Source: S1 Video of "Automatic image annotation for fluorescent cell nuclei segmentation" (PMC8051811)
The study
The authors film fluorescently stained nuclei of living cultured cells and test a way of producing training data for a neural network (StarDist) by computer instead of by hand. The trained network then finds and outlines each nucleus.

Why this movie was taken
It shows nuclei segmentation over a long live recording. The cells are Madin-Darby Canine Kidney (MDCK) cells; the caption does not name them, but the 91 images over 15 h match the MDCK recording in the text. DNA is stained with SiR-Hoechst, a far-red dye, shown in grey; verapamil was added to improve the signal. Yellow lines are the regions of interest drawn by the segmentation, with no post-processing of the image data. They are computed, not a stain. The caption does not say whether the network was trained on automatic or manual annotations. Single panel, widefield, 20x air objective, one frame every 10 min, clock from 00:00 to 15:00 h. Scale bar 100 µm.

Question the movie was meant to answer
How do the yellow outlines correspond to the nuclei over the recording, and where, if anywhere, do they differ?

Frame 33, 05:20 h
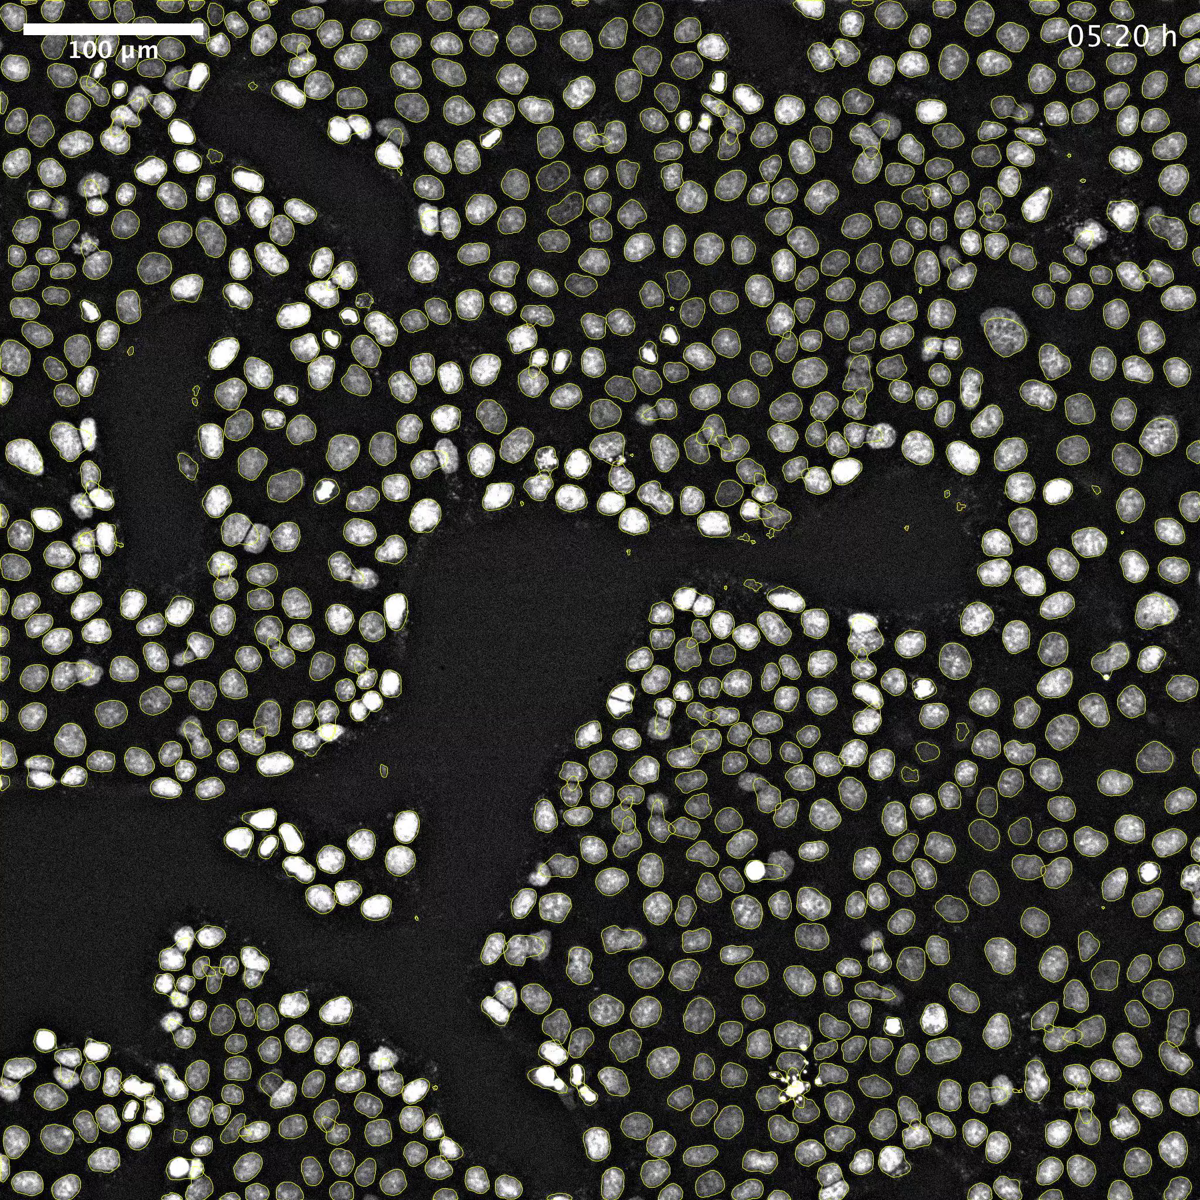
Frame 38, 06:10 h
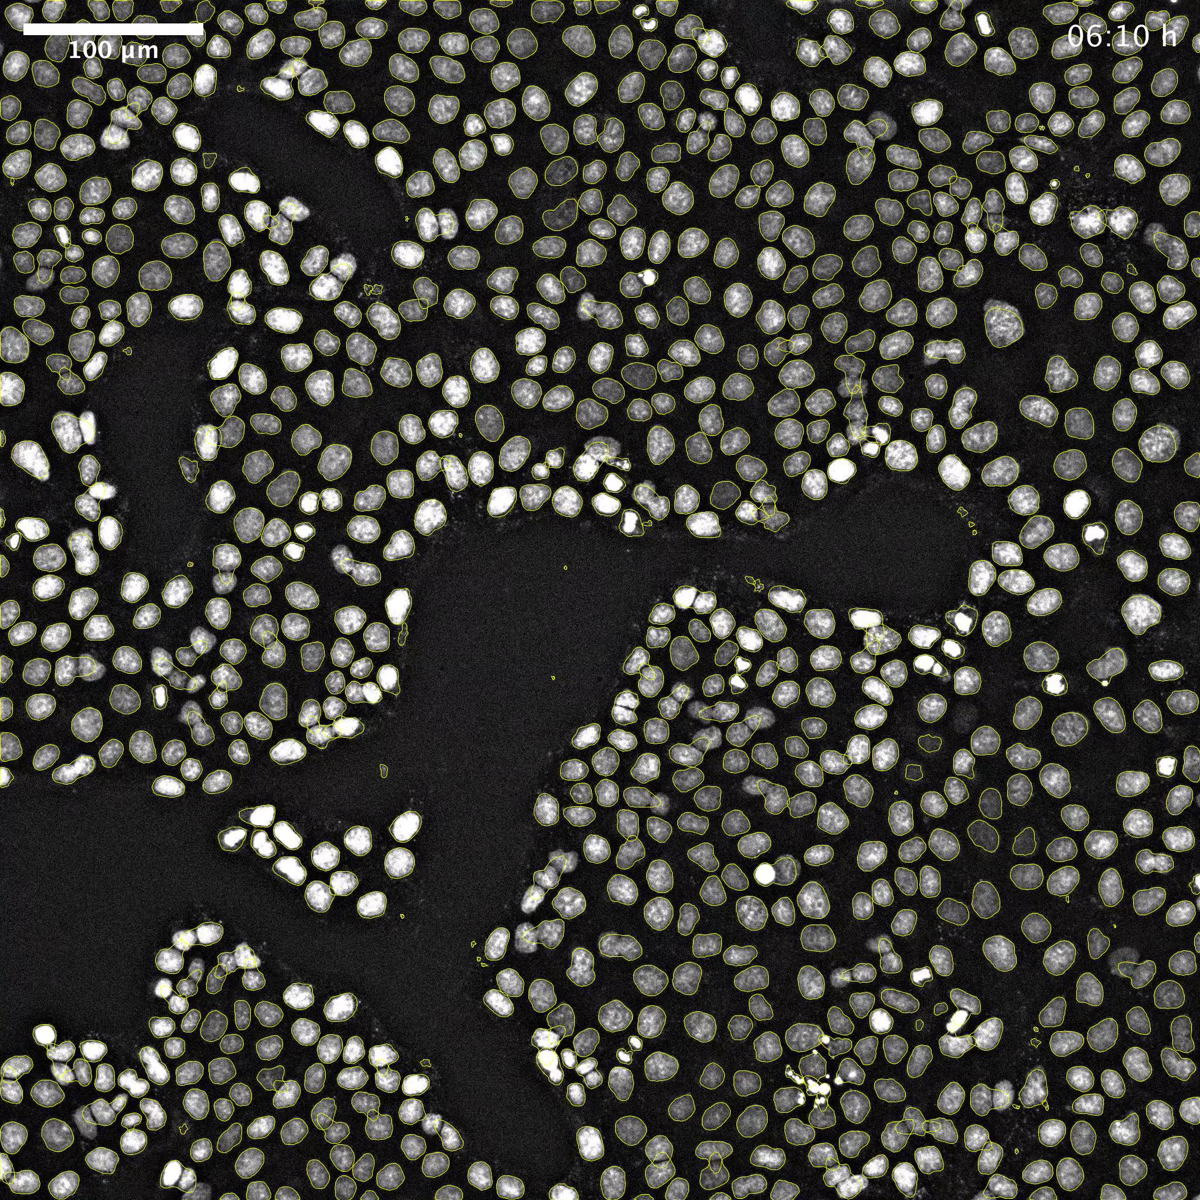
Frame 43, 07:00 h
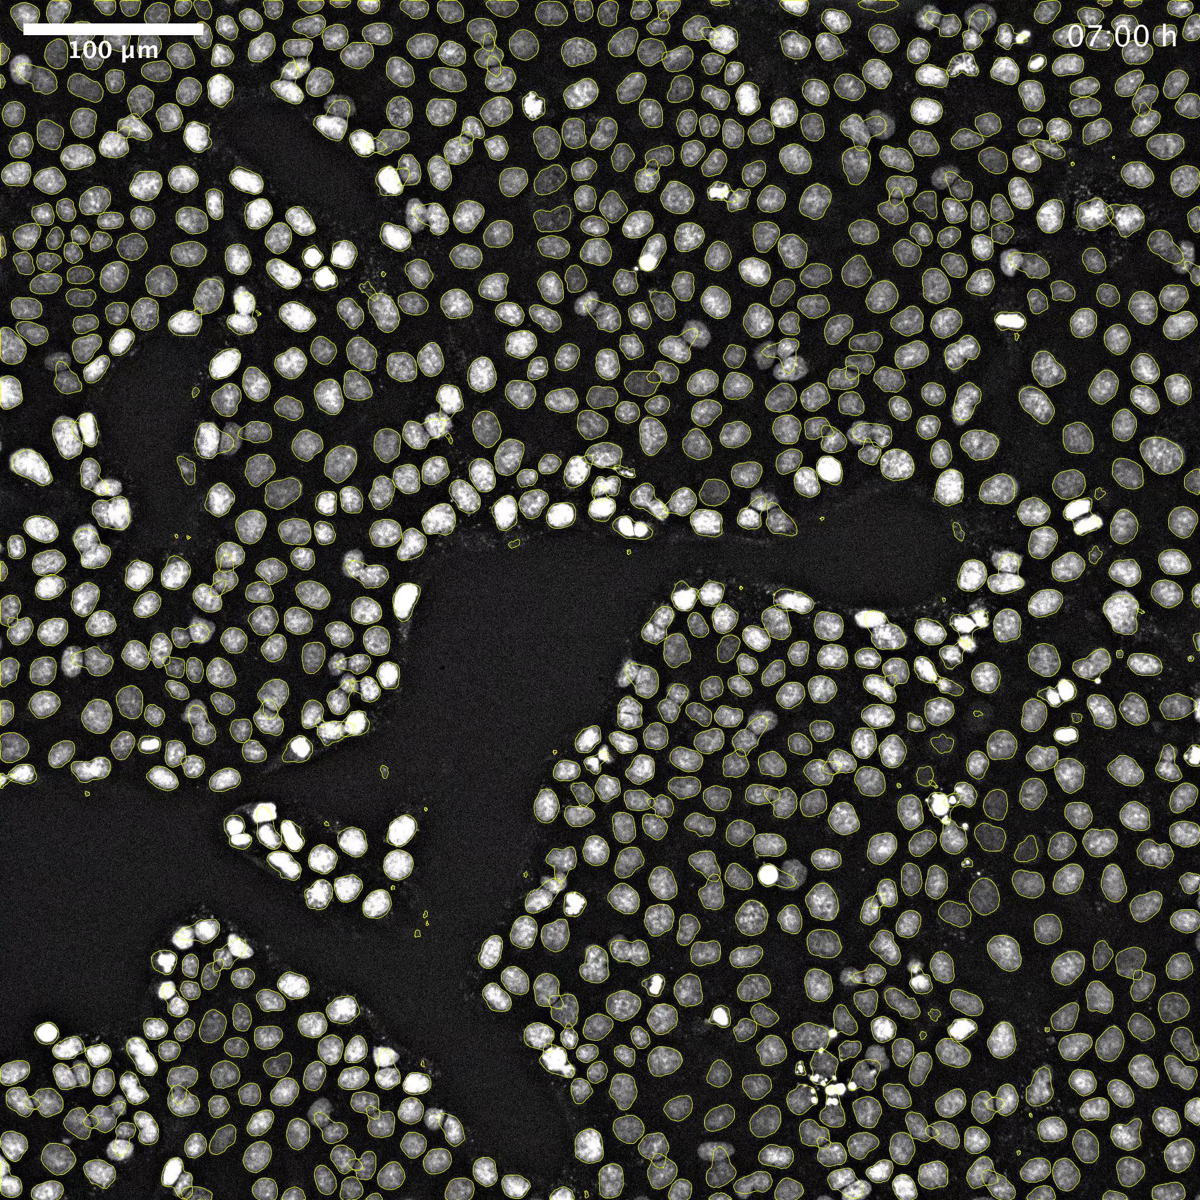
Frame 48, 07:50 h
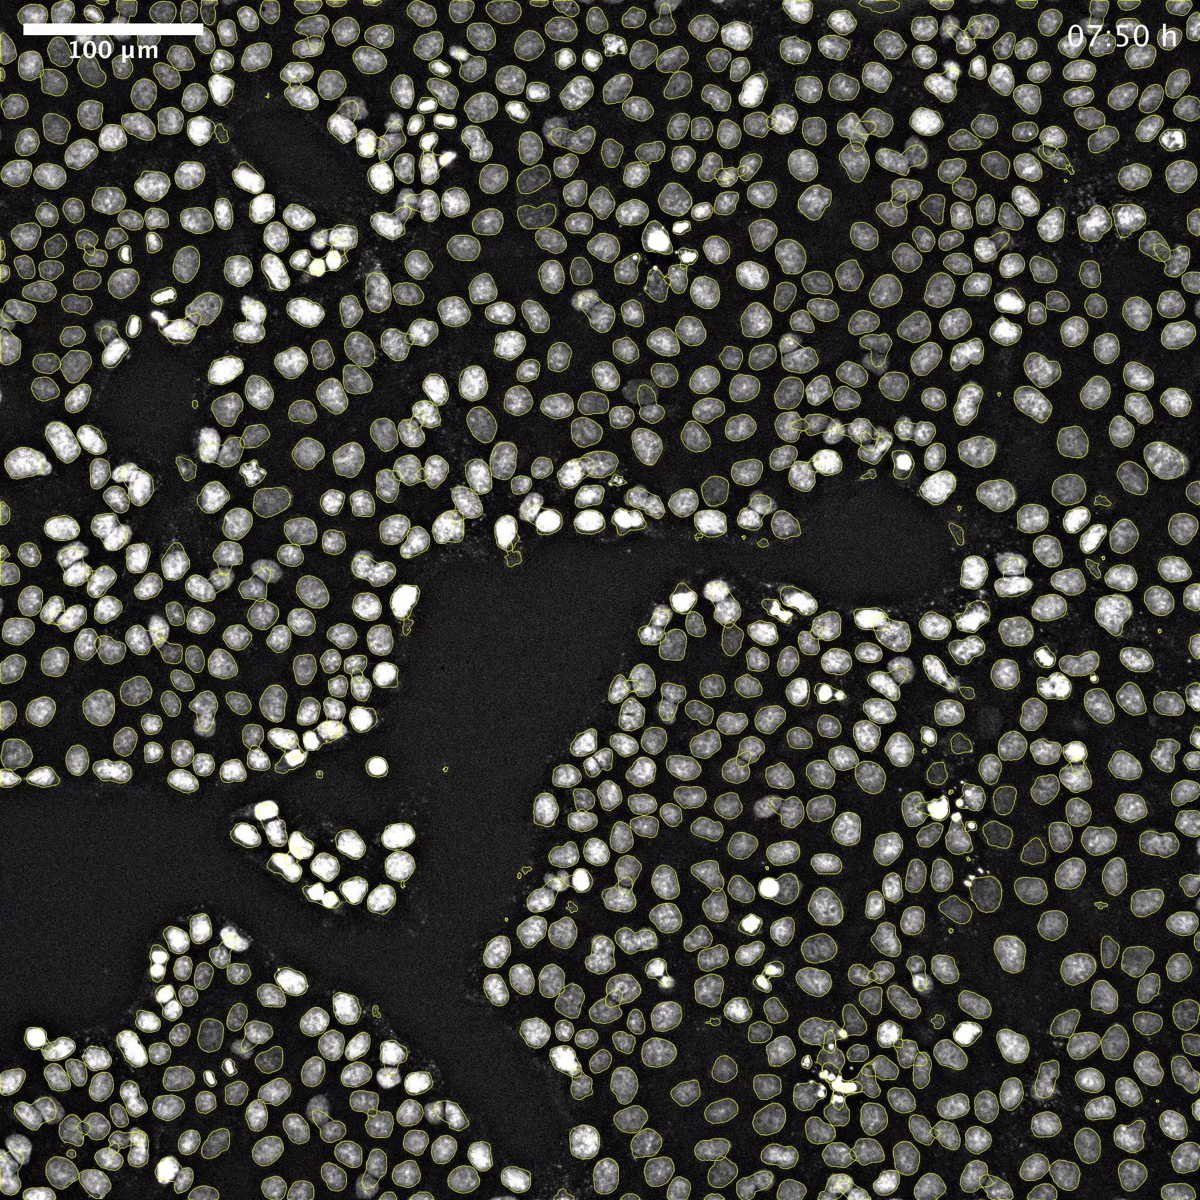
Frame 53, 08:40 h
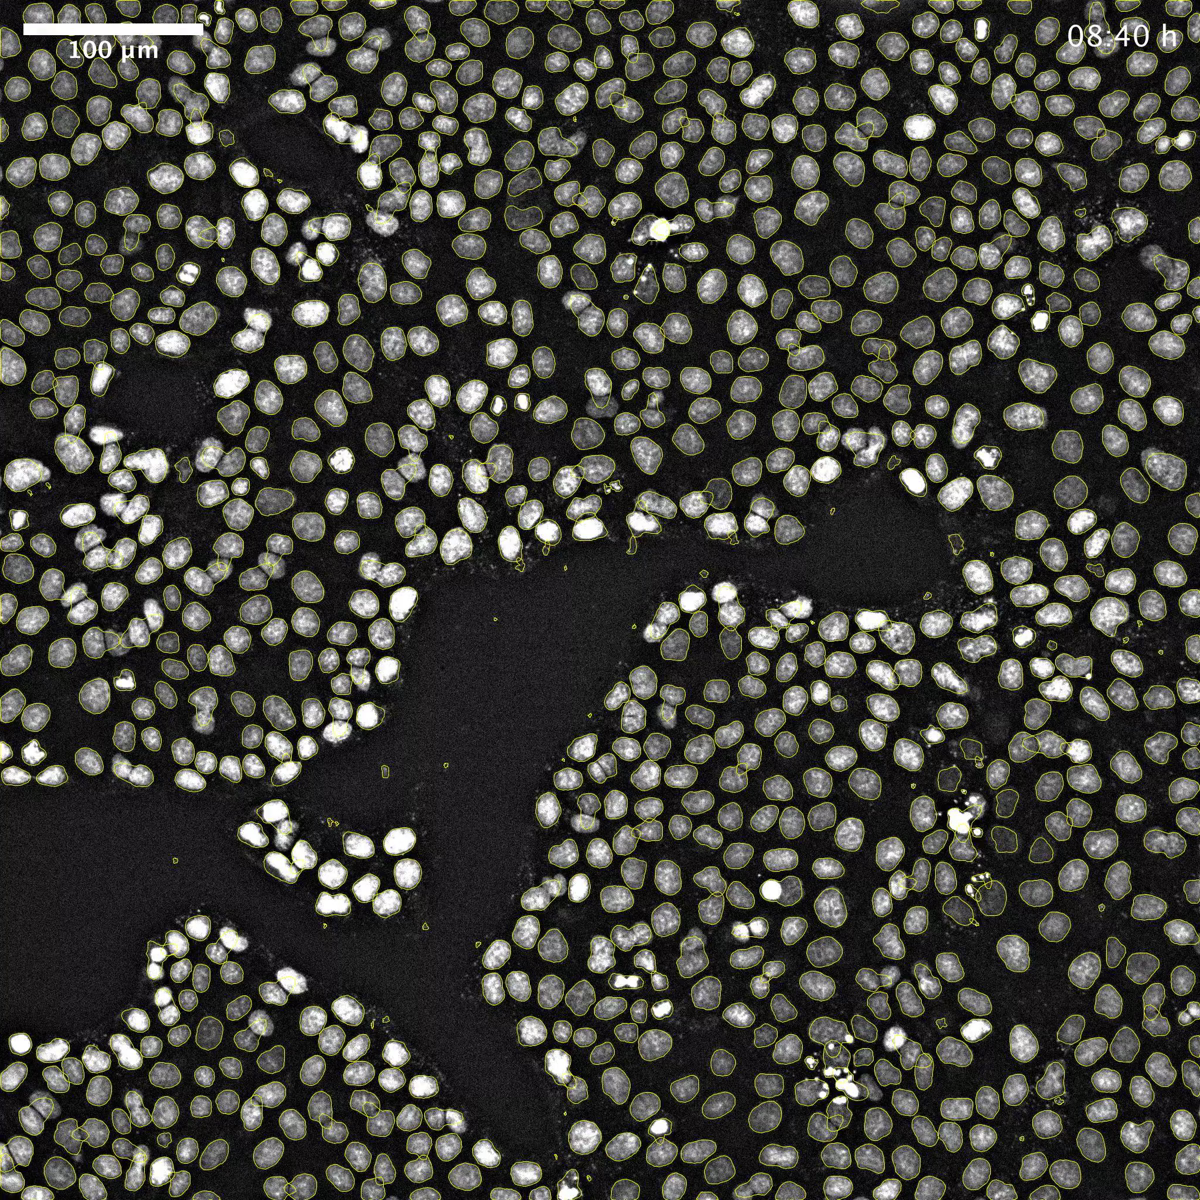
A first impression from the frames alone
Neighbouring cells divide in small, nearly synchronous bursts that recur in the same tissue. Seen: neighbouring groups condense and split within one or two frames of each other: several plates around 04:40-05:00 in the far-left tissue, two adjacent nuclei at 10:10-10:30, three at 10:40-11:00, two at 11:50-12:00, two at 12:20-12:40, and another group from 14:40. The earlier automatic count gave 13 pairs 16-28 µm apart splitting within one frame, against about 6 when times were shuffled, with no excess at larger distances. Established: sister cells often have similar cycle lengths. Inference: one-cycle-old sisters are the simplest source, but groups of three or more could mean cousins still in step, or local mechanical release into mitosis as a nearby gap closes. The short range argues against a field-wide cue such as medium change or light.

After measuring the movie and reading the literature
Neighbouring kidney cells often divide nearly together
In one 15-hour film of canine kidney cells, 24 pairs among 251 detected divisions were close neighbours splitting within one frame of each other, about 1.4 to 2.6 times the number chance predicts depending on the comparison, but larger bursts were no commoner than chance and the film cannot show whether the partners are sisters.

Two limits come first. No independent recording exists, because the paper's second film is the same field. And no synchronous pair, 0 of 24, could be traced to a shared birth, so cause is untested.

What is seen is real. In several places two neighbouring nuclei condense, form separate plates and give four daughters in the same or adjacent frames; at one site three cells do so around 07:30 h. Among 251 divisions, 24 pairs lay under 29 µm apart within one frame.

The excess depends on the comparison. Shuffling times over the whole film predicts 9.3 pairs, but ignores rising and uneven division rates. Jittering times by 60-90 minutes predicts about 14; replacing each mitosis by a random nucleus within 60 µm, which respects density, predicts 15 (p 0.006-0.013). The tightest nulls give 16-18 (p 0.02-0.06). Measured an hour before division, 15 pairs lie below 26 µm against 8-9.5 expected, borderline. So 39-74% of what the eye picks out is chance. The p values are generous, since range and region had been named from this film.

'Bursts' is too strong. Clusters of three or more match chance (3 against 2.5), and exact same-frame pairs barely exceed it (7 against 5.8). The upper-left holds the excess (15 against 7.3); elsewhere none is shown (9 against 6.6). The claim of no excess at larger distances fails on the pre-mitotic measure. There is no strong field-wide pulse.

Kin still in step is the simplest inference. MDCK sister cycle lengths are the most similar, and 93% of 41 surviving sister pairs here remained within 29 µm for ten hours. The published median cycle, 16.2 h, exceeds the film. Against kinship, the closest pairs show no clear excess and synchronous partners were no closer in their past than other dividing neighbours. Release from a G2 hold, known in dense MDCK sheets, is possible, but synchronous cells were not nearer to gaps.

The source passages, Figs 4 and 7 and supplements S1 and S3 do not report this; Figs 1-3, 5, 6 and 8 were not opened. The nearest opened paper is PMC6478688; what remains new is a count in one film. The deciding test is an independent film over two cycles with lineage tracing, asking whether any excess survives once kin are removed.

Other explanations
1. Chance plus slow regional rate variation only (about 30%). FOR: p rises to 0.02-0.06 with ±30 min jitter, the 40 µm density-matched null, or pre-mitotic distance; lag 0 and groups of three or more match chance; no excess outside the upper-left; the range and region were already known from this film. AGAINST: the 60 µm null and ±60-90 min jitter give p 0.006-0.013; upper-left alone p 0.005.
2. Local coupling of unrelated neighbours, e.g. release from a mechanical G2 hold (about 12%). FOR: excess at short lag; lag 0-1 in 10 of 49 separated-history pairs versus 12 of 91 close-history pairs (difference not tested); a density-controlled G2 pool exists in MDCK. AGAINST: synchronous cells are not nearer to gaps (median 90 versus 67 µm, p 0.13); no force, junction or cell-cycle marker, so the mechanism is untested.
3. Binucleate cells or a lingering bridge (about 3%). FOR: some plates abut. AGAINST: the eight pairs inspected were separate nuclei before mitosis. No membrane marker.
4. Detection artefact (about 3%). FOR: mispairing inflated the first list, 35 pairs <29 µm against 24 after cleaning; a few rim pairs remain unclear; recall unmeasured. AGAINST: image strips confirm most pairs; the top-rank set made without the exclusion rule, which can remove true lag 1-4 pairs, also gives an excess.
A strong field-wide medium or light cue is disfavoured by near-Poisson detrended counts.

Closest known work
Nearest opened: PMC6478688 (passages): MDCK H2B lineages; cycle durations most similar in sisters, then granddaughter pairs; no detectable external influence. Same cell line and supports the kin explanation; it follows lineages, and the passages read do not count synchronous neighbours against a density-matched chance level.
PMC7018508 (opened in passages): sister and up to second-cousin cycle correlations in human cancer cells and mouse ES cells; no significant cycle-length difference between regions. Same principle, no neighbour-level mitosis test in the passages read.
PMC7617330 (opened in passages): dense MDCK monolayers hold cells in G2 through E-cadherin and Wee1, and wounding rapidly induces mitosis. Same cells, possible local mechanism; population-wide, not pairwise.
PMC7594744 (abstract only): ES sisters joined by bridges, correlated in fate exit; not mitotic synchrony. PMC8933001 (abstract only): ordered mitotic wave in fly sensory precursors.
Left as new: only a count of near-simultaneous neighbour mitoses in one MDCK film, with a modest, borderline local excess. The searches found no direct match in titles or openings, which is weak evidence of absence.

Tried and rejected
First candidate score caught debris and rim pairs; replaced by a one-becomes-two score. Partners approaching at mitosis: suggested by selected pairs, not different from non-synchronous pairs when selected on earlier distance (p 0.22, 0.41, 0.53). Sister tracing: six births called inside the film, several implausibly early (1.5-4 h, likely errors); none links a synchronous pair. Clusters of three or more: chance level. Lag 0 alone: 7 versus 5.8. Gap proximity: no link. Excess outside upper-left: not shown. S2 as replicate: same recording. Jitter nulls keep positions fixed while tissue drifts.

